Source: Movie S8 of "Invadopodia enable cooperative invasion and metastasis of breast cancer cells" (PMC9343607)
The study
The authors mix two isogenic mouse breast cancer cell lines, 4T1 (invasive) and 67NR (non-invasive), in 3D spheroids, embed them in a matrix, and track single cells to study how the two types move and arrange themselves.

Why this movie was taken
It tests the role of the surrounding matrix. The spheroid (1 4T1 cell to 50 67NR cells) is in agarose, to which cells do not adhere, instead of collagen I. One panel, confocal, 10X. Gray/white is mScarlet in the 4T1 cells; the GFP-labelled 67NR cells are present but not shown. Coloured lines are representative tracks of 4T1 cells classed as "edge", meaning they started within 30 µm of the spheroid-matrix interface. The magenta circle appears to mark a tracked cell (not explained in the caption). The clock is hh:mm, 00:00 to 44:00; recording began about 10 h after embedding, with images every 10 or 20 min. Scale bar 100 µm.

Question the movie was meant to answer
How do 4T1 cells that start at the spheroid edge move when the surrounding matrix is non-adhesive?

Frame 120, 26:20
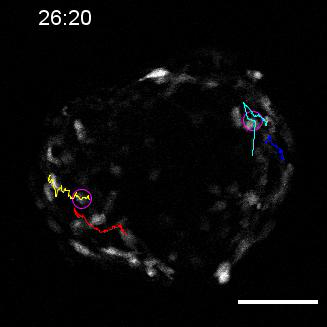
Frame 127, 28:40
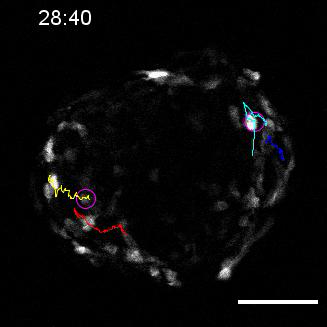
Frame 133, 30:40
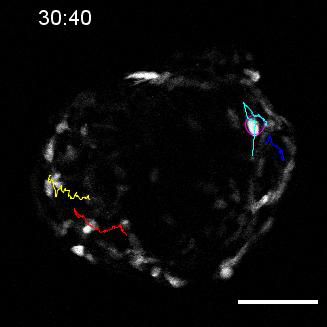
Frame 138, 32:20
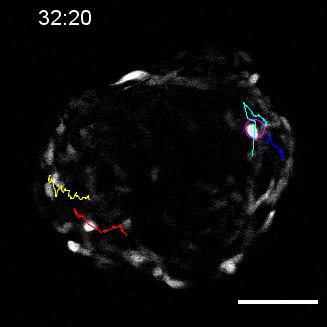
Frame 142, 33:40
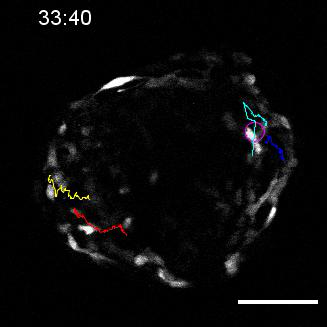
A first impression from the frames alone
A 4T1 cell glides about 80 µm along the non-adhesive wall, faster than any tracked inward mover. Seen: the brightest untracked rim cell travels around the upper boundary from about 26:20 to 44:00. It changes from a forked front to a smooth crescent and then a spindle. It sometimes extends its tip before the body follows, stalls and backs up at 36:40-41:20, then resumes. Rim cells near its path do not shift with it. Known: agarose offers no integrin ligand. Inference: the cell uses neighbouring cells as substrate and the wall as a frictionless guide, or it uses confinement-driven, weakly adhesive propulsion. A smooth wall may therefore favour tangential transport over inward movement. The reversal after a front extension argues against purely passive sliding.

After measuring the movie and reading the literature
A tumour cell runs along the spheroid rim
In one tumour spheroid set in non-sticky gel, a single cancer cell made a 7-hour run of about 67 µm along the rim with a second cell close behind; because one cell in a sticky-gel spheroid made a similar run, the non-sticky wall does not seem to be needed.

The first reader saw a bright 4T1 cell travel along the upper rim of an agarose-embedded spheroid. The pixels confirm it, for one cell in one spheroid. It is linked from frame 61 to the end and forms an unbroken band in kymographs. Between frames 120 and 173 it moves 83 µm net, but not as a steady glide: after hours of near rest it makes a burst of 67 µm in 7.3 h, stalls for almost 5 h, then resumes. During the burst its radius hardly changes while its angle shifts by 29°. Its best 6.7 h speed, 9.2 µm/h, exceeds that of all four long tracks in this movie, the highest being 5.7 µm/h.

Its tip extends before its rear, it lengthens, and its front withdraws about 11 µm before advancing again. Five other rim sectors shift only 3-7 µm, so the spheroid is not rotating. This favours active crawling, but the cause is untested: no cytoskeletal marker, inhibitor or 67NR channel is shown.

One part of the observation is wrong. A dimmer labelled cell just behind moves with it, at about 7 µm/h against 8 µm/h for the leader's rear. Either it follows, or both are carried by unlabelled 67NR cells. Another dim cell sits ahead, and the leader's front withdraws on coming close: one event, suggesting contact.

The idea that a smooth non-adhesive wall favours tangential transport is not supported by the collagen control. In S3 one cell reaches the rim and runs along it for 88 px, at up to about 9.2 px/h. The raw signal is continuous, though a sudden brightening warns of movement in z. The authors' angular fits for 4T1 edge cells are alike in collagen and agarose, though their rad² values look too large. S9, a second agarose spheroid, shows no comparable run in the readable rim. Nor is the interface certainly ligand-free: 4T1 spheroids contain laminin, collagen I and fibronectin. Bleb-like propulsion under agarose, known for isolated melanoma cells, is not excluded.

How common such runs are is unknown: my automatic linker missed both known runs, so its counts cannot be used.

The authors had this cell. S7 is the same recording and circles it, and Fig. 4c draws an arc along its path; the text on agarose discusses only radial movement. The finding is real but ordinary: a plotted, undescribed track, with a follower the first reader missed.

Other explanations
1. Weakly adhesive, confinement-driven propulsion against the wall, 0.1. For: wall present, cell flattened. Against: similar run in collagen (n=1); no rounded leading bleb seen at this resolution. Not excluded.
2. Passive carriage by a local flow of rim cells, 0.15. For: the follower co-moves at nearly the same speed, which was the reader's own refutation test for 67NR neighbours, and 67NR cells are hidden. Against: tip-first extension, withdrawal and re-advance; five other sectors move only 3-7 µm; a dim cell ahead moves little (about 95→84 µm).
3. Different cells entering the plane in turn, below 0.05. Against: unbroken band and continuous shape. Partial z movement is possible (brightening).
4. Drift or refocus, below 0.02. The only discontinuity is 8 h before the burst; other sectors stay put.

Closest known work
PMC9343607 (opened, source; nearest): plots this track and angular displacement. Left as new: only a description of the burst, the follower and the stall.
PMC4522647 (opened, passages): melanoma cells confined between agarose and uncoated glass migrate with a large leader bleb. Same: non-adhesive confinement by agarose. Differs: isolated cells with no neighbours to grip, rounded bleb rather than spindle.
PMC10875056 (opened, passages only): MCF7 spheroids in collagen and agarose; growth and stress. No rim tracking in the passages read.
PMC2645686 (abstract only): spheroids under compressive stress in agarose.
PMC9943890 (abstract only): collective rotation of epithelial colonies; differs, no whole-rim rotation here.
PMC10427406 (abstract only): macrophages crossing non-adhesive gaps; different cell and geometry.

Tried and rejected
Scripts in checks used the wrong axis and gave empty output; redone in checks. Circle detectors in checks failed; a ring filter worked, but automatic linking failed its positive controls: in S7 it broke the glider's own track and gave 5.4 instead of 9.2 µm/h, and in S3 it missed the 9.2 px/h cell (highest 4.0). The S7 and S3 all-track maxima (161 and 75 fragments) are therefore not used to say that such runs are rare. Boundary tracing failed in dark sectors, so distance to the wall was not measured and contact with agarose is inferred from position. Splice, drift and rotation rejected. Identity switch in S3 tested: band continuous but brightness jumps.

